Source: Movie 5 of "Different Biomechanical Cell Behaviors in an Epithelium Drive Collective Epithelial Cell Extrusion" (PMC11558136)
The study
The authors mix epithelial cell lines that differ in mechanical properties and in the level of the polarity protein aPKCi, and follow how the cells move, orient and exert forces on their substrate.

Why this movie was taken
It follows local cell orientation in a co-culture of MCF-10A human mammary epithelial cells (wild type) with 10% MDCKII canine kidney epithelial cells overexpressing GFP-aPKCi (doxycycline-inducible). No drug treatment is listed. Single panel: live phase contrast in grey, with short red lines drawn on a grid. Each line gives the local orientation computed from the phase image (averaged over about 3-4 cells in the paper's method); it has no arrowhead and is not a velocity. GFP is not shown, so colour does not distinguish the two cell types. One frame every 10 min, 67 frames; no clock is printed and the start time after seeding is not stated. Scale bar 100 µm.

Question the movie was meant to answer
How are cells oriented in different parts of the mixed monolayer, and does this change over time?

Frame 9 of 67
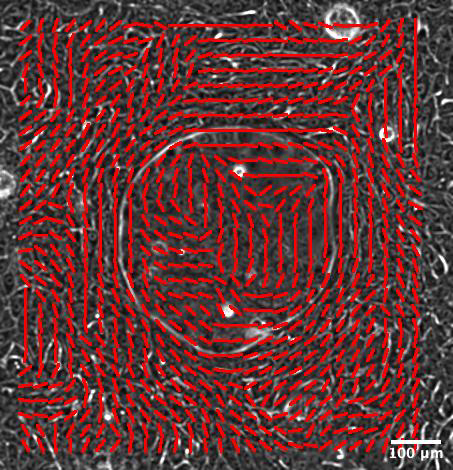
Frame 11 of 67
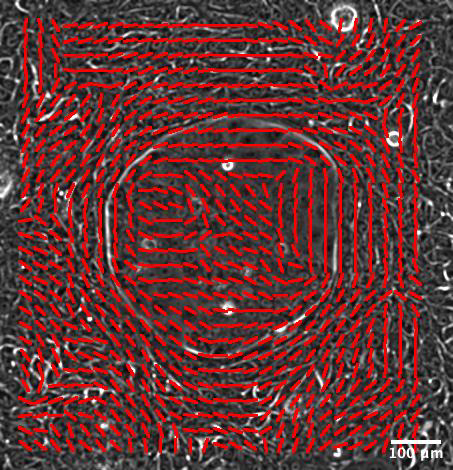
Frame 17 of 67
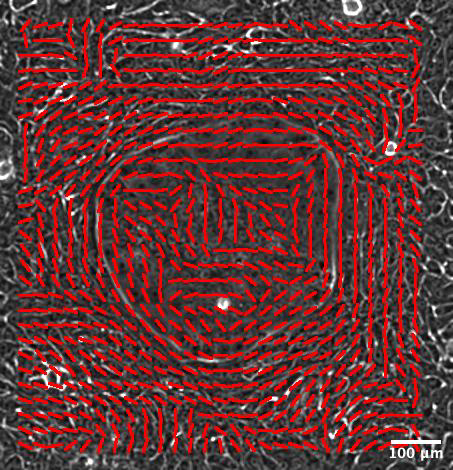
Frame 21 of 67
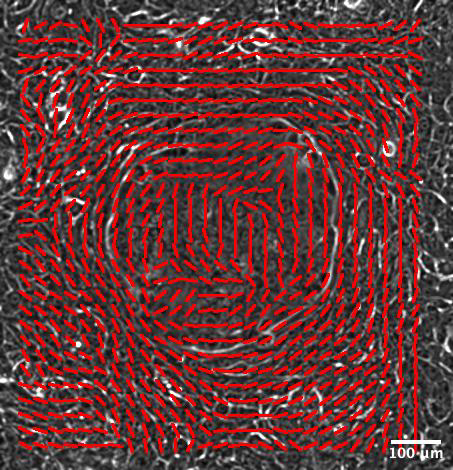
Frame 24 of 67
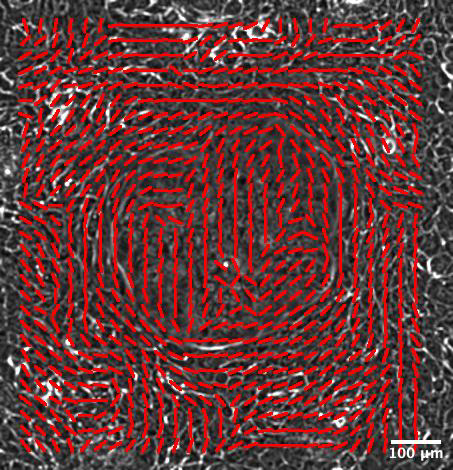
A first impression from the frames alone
Core axis may report the direction of flank movement rather than flip at random. Seen: while the left flank advances (about frames 9-12), cells in the left interior lie crosswise, along the direction of advance. When the flank withdraws (about 19-25 and again 46-58), the core becomes largely upright, across the direction of withdrawal. During the standstill between (about 28-41) blocks are mixed, and upright order is lost around 59-62 once the left flank stops. Inference: stretch along the advance and compression along the withdrawal would rotate weakly elongated cells in this way, so the core would act as a strain gauge. The notes instead favoured unstable averages of nearly round cells. The link is by eye and has exceptions: upright axes above the base during pauses, and the brief upright return near frames 63-65.

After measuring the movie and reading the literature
Island core axis not shown to follow edge
In this one island the middle cells look crosswise in only 4 of 15 frames of left-edge advance and upright in 41 of 51 frames of retreat, but their axis does not follow edge speed or stretching from frame to frame, so it is not shown to be a strain gauge.

Three tests the claim needs could not be run: single-cell segmentation, an isotropic null for core cells, and imposed strain. What follows concerns one island in Movie 5, with one island each from Movies 8 and 3 for comparison.

The island, made of MDCK cells, first spreads to the left inside a sheet of MCF-10A cells and then shrinks. The first reader proposed that its middle cells turn with the left edge: crosswise when it advances, upright when it retreats.

Part of this is seen. I recovered every drawn line and traced the rim in all 67 frames. The core is upright in 41 of 51 retreating frames but crosswise in only 4 of 15 advancing ones (3 of 15 for the left interior). At the fastest advance the left core is not crosswise. There is no standstill at 28-41, only slower retreat, and upright order drops at 59-62 while the edge is still retreating.

The link does not survive measurement in Movie 5. Core axis and edge velocity correlate overall (r=0.53), and some surrogate tests pass, but both change slowly with time. Detrended, r=0.18; within frames 18-67, r=0.16. A strain gauge should respond to directional strain, which gives r=-0.07. When upright order is greatest, shrinkage is nearly equal in both directions.

Movie 8, without overlay, is mixed evidence. All 8 withdrawing hours are upright, and 9 of the first 12 advancing hours are positive, as proposed; detrended axis and directional strain correlate in the first 48 h (r=0.56). But this disappears over the full movie (r=-0.02), and 0 of 9 later advancing hours are crosswise. The velocity link falls to 0.05 once island shape is held fixed; shape predicts better (r=0.81). Core order is about 0.1 against 0.29 in the aligned ring. My same-outline control elsewhere may include aligned cells, so I do not claim the core is isotropic. Movie 3 gives r=0.30 for velocity.

I judge that the core axis changes slowly and that full-length lines exaggerate its order. Why it drifts is untested. A memory of island shape is the lead worth keeping, supported in Movie 8, partly in Movie 3, and not in Movie 5.

The paper plots orientation through an island (Fig. 2D) without relating it to edge movement. Stretched epithelial cells are known to elongate along the stretch (PMC7613005). Fig. 1, lower Fig. 3, Fig. 4, S1 and S3 were not viewed as images.

Movie 5 is labelled 10 min per frame, but frame count and its match with Movie 8 suggest about one hour (inference).

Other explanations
1. Accumulated shape: cells share the island's overall elongation, a slow memory of net strain. About 20%.
FOR: Movie 8 core Qxx follows outline elongation (r=0.81 all hours, 0.87 first 48 h; detrended 0.69, p=0.058); deeper core margins 0.67 and 0.51; filter scales 0.62-0.79; partial r with velocity held fixed 0.52. Movie 3 diagonal component r=0.66, p=0.005.
AGAINST: Movie 8 diagonal component r=-0.06. Movie 3 x-y component p=0.09, and only 0.17 late. Movie 5 r=0.35 (p=0.19), detrended -0.28. The fall in r with deeper margins leaves rim leakage possible.

2. First reader's gauge of flank motion or strain rate. About 12%.
FOR: the sign counts and the first 48 h of Movie 8 given above. AGAINST: the detrended, within-retreat and deviatoric tests in Movie 5, full-length Movie 8, and 0 of 9 later advancing hours crosswise.

3. Pure random flipping of nearly round cells, without memory. About 3%. Upright order holds for about 20 frames, so it is not frame-to-frame noise. Slow wandering of a weak average remains part of the leading explanation.

4. Camera, compression or display anisotropy as the sole cause. Not likely: no upright bias outside (Movie 5 far-field Qxx -0.01 to 0.17; Movie 8 about 0). Discrete angles and unit-length lines do exaggerate order, and late debris or piling up may contribute after about frame 59.

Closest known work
Nearest opened: PMC7613005 (passages). Xenopus epithelium and vertex model; stretch elongates cells on average along the stretch, which the authors call consistent with earlier work. Same: the strain-to-shape rule behind the proposal. Differs: imposed stretch, not a self-moving island. What is left as new: nothing established; only the shape-memory lead in Movie 8.

PMC11558136 (source, opened): same system and orientation profile through an island (Fig. 2D). Differs: no comparison with flank or strain.

PMC11459176 (opened, passages): simulated monolayers where flow deforms and aligns cells in proportion to shear rate. Differs: model, no islands.

PMC11059169 (abstract opening only): contractile stress and cell-body axes can be systematically misaligned.

PMC8478414 (abstract opening only): radial alignment at the boundary of confined fibroblasts.

Searches 30-32, 34-36 and 38 showed no paper on core axis following flank advance and retreat in a sorted island; titles and abstracts only.

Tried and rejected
- Raw structure tensor between the red lines in Movie 5: too few clean pixels, leakage control left about 11 pixels, discarded as evidence. Its signs in frames 9-12 and 46-58 agree with the first reader.
- Lags of -8 to +8 frames: left core peaks at +2 to +4 frames (r=0.65); broad, as a shared trend gives, though a delayed response would look the same.
- Left and right halves separately; x-strain, deviatoric strain and outline shape as predictors: none significant after detrending.
- PIV in Movie 8: divergence agrees with outline area change (r=0.69), so the flow measure works; its deviatoric part predicts the core axis in the first 48 h but not over the full movie.
- Same-mask control in Movie 8 may include aligned ring cells, so it is a biased null; unit-line comparison was only partly usable because late frames had no core nodes.
- Movies 4 and 6 viewed, not measured. Individual cells not segmented.

